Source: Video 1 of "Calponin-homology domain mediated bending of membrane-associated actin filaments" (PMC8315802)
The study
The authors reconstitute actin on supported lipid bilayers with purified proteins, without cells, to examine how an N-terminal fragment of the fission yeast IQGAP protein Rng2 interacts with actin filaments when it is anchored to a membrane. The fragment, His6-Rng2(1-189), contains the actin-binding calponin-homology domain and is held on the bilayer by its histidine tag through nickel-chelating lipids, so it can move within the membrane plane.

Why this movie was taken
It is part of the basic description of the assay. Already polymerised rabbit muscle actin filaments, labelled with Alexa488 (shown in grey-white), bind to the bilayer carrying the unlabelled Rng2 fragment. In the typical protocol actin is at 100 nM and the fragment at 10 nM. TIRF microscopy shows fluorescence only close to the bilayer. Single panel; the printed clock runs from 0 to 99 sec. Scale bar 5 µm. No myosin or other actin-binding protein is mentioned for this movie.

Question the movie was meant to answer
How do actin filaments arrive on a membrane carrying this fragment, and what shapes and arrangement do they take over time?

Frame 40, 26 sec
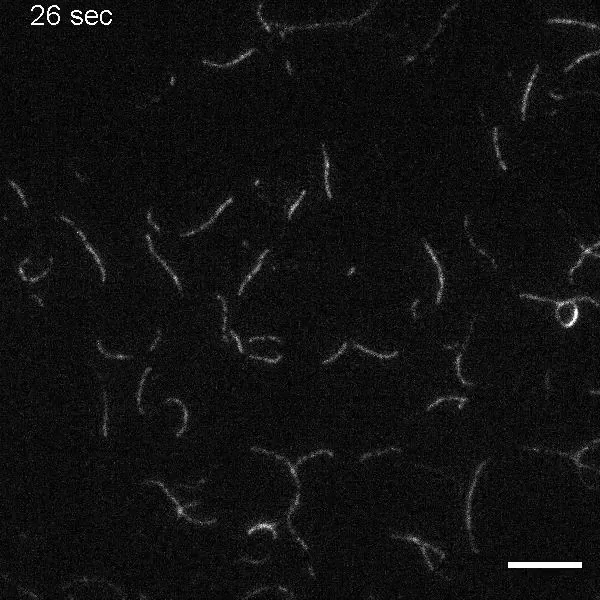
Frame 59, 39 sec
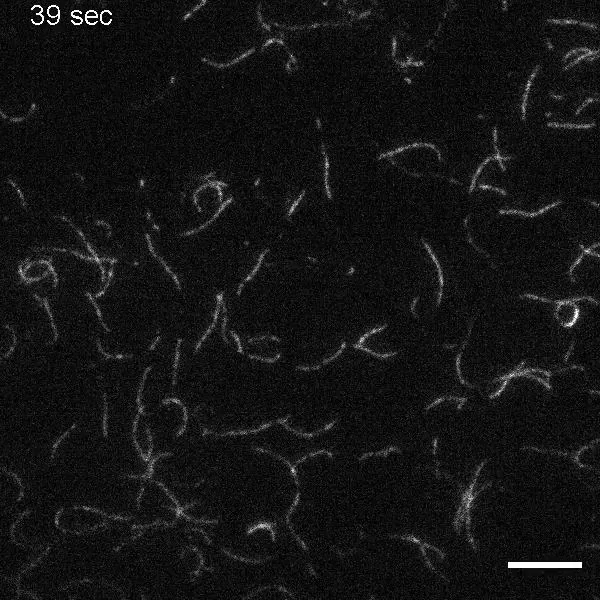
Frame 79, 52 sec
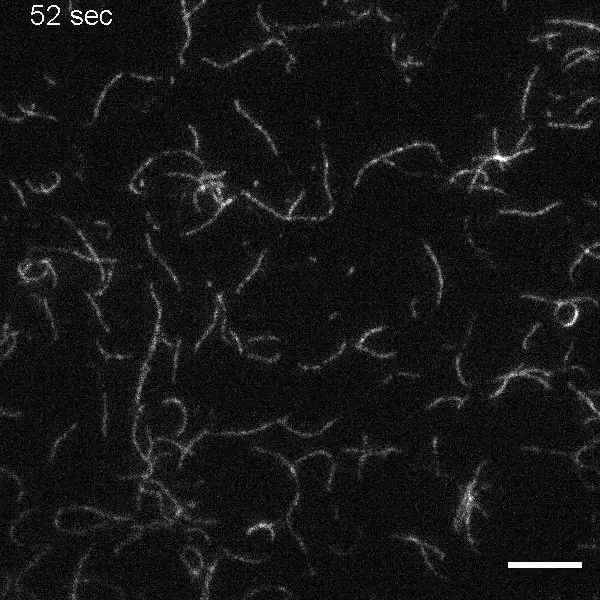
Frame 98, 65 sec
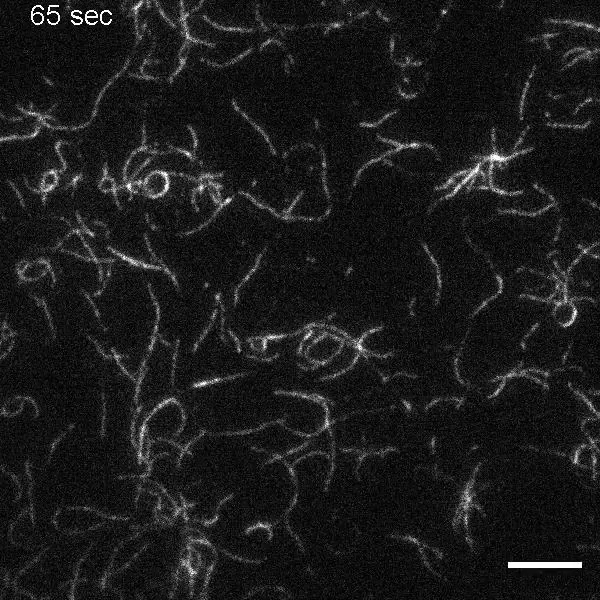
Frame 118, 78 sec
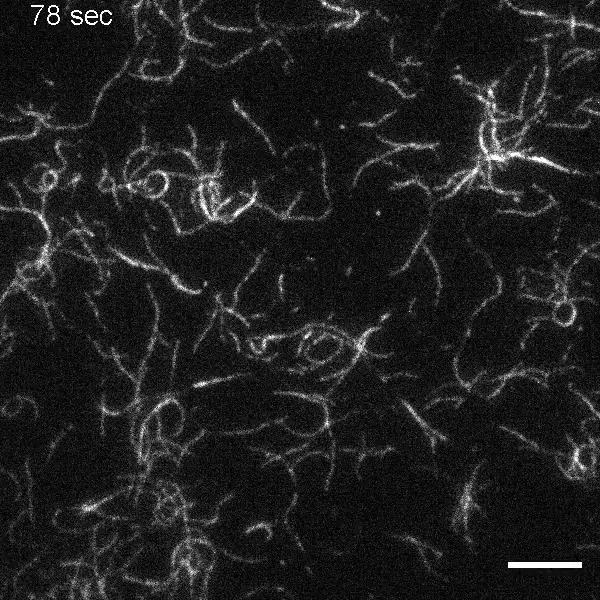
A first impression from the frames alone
The two best-resolved curling filaments turn in the same sense. Seen: followed from base to free end, the left hook runs from its left base along the bottom and up the right side before closing. The arc runs over its top, down its left side, then along the bottom into the ring. Both turn counterclockwise in the displayed image. Inference: a shared sense would point to chirality, for example a helical filament bound in one registry by the CH domain and unable to rotate on the membrane. Two cases could agree by chance, the first ring's sense is not clear in these sheets, and the image may be mirrored.

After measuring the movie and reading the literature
Two actin curls turn the same way
Two actin filaments settling on a protein-coated membrane do curl the same way, but about 7 of 17 scored in the same movie curl the opposite way, and the paper already shows, with one filament end labelled, that curling has a fixed handedness.

The decisive test, a marked filament end, cannot be run in Video 1, and the test for one shared landing sense came out against it. The first reader's description of two filaments nevertheless holds. The left hook begins at its left end at frame 73, runs along the bottom to the right by 74, over the upper right at 76, and closes across the top between 83 and 89. The broad arc appears across the top and left side at 73, then extends along the bottom and up the right at 89-91. Sector arrival times give the same order. The arc's closure is uncertain, because most of the bright ring appears in one step at 92. The first ring is also counterclockwise.

Other filaments disagree. A curl at the far left lands clockwise at frames 31-34. Automatic ordering gave 13 counterclockwise and 10 clockwise. Scoring by eye gave 10 and 7 of 17, p about 0.63, the last two not blind. Video 2 lands clockwise, and one formin-grown filament in Video 5 has arms turning each way. Two matching examples are therefore weak evidence.

Mixed landing senses do not argue against chirality, since a curved line read from its other end has the opposite sense. The authors marked the plus end with capping protein and found anti-clockwise bending in 14 of 14 filaments, with the tag at either end of the protein; they attribute the hand to the order of the actin-binding sites. I could confirm the landing order in 2 of 2 filaments of Video 4. Video 3 does not resolve it, because nearly the whole ring appears at once; I had first counted it as support. The reported 34 of 36 rings rotating counterclockwise on myosin II fit if the minus end leads, which is my inference.

The best reading is that curly bends actin with a hand fixed by polarity in this assay, and that either end may touch down first. The second part is untested, as is the molecular cause. Crowding and scoring error may contribute to the mixed count. I found no statement on mirroring, so the absolute hand rests on the displayed images.

The chirality idea is right in direction, poorly supported by the two filaments that prompted it, already counted in the source paper and repeated in a review. A related study reports supertwisting of actin by the same domain, a possible but unproven mechanism. What remains new is a landing-sense count with no significant bias, so interest is low.

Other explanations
1. The two focal curls agree by chance. For: if either sense is about equally likely, two match half the time; 10:7 of 17. Against: nothing. It coexists with the best explanation; about 85% for this pair.
2. Every filament lands counterclockwise, for example always plus end first. For: the marker lies at the first-landed end in both Video 4 filaments and is visible before the ring in Video 3. Against: 7 of 17 clockwise in Video 1 and clockwise Video 2. About 3%. A weak plus-end-first bias is neither shown nor excluded.
3. No chirality; random even at fixed polarity. For: mixed unlabelled senses. Against: 14 to 0 with labelled ends. About 3%.
4. Mixed senses in Video 1 arise partly from my scoring, crossing filaments or bending unrelated to curly, rather than from which end lands first. For: crowding, many skipped events, mild bends included; the glass control still bends weakly. Against: the clean clockwise curl and Video 2. About 25% as a major contributor.
5. Drift, or flow acting on the whole field, sets the sense. Against: opposite senses in one field, small drift. About 4%.
6. Camera mirroring would swap the absolute hand but not create agreement. Not testable here; no statement found.

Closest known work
PMC8315802 (source, passages and figures opened): same protein, assay and handedness claim, with polarity marked. Differs only in using a labelled end instead of first touch. What is left as new is only the unlabelled landing-sense count in Video 1 (10:7 of 17), which supports no new mechanism.
PMC10111394 (review, passages opened): says Palani and colleagues saw consistently anti-clockwise bending and suggests inherent chirality. Same claim, secondary source.
PMC9610768 (passages opened): the Rng2 CH domain supertwists actin on a lipid bilayer by high-speed AFM and cites the ring result. A possible related mechanism; no bend direction in the passages returned.
PMC12867714 (not opened, abstract opening only): chiral curved actin movement on Chara myosin XI; motor driven.
PMC5979038 (not opened, abstract opening only): chiral vortices of treadmilling FtsZ on membranes; a different polymer.

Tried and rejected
Automatic skeleton ordering: splits crossing filaments, accepts weak orderings and missed both focal curls; rough support only.
Hidden-mirror montage: crowded and one-step events were skipped; the focal cases were known to me; the last two candidates were scored with mirror state visible.
Video 3 as evidence of landing order: rejected, nearly all sectors arrive at frame 30.
Video 6 right: rejected, no consistent sector order.
Broad-arc ring closure after frame 91: rejected, most sectors arrive in one step.
The inner loop near x 305-330, y 340-355 is crowded; its lower arm was scored clockwise with low confidence.
Positive controls for the sector measure: Video 2 came out clockwise, Video 4 left and right and Video 6 left counterclockwise, matching the eye.
Videos 7-9 were not opened (limit of five).

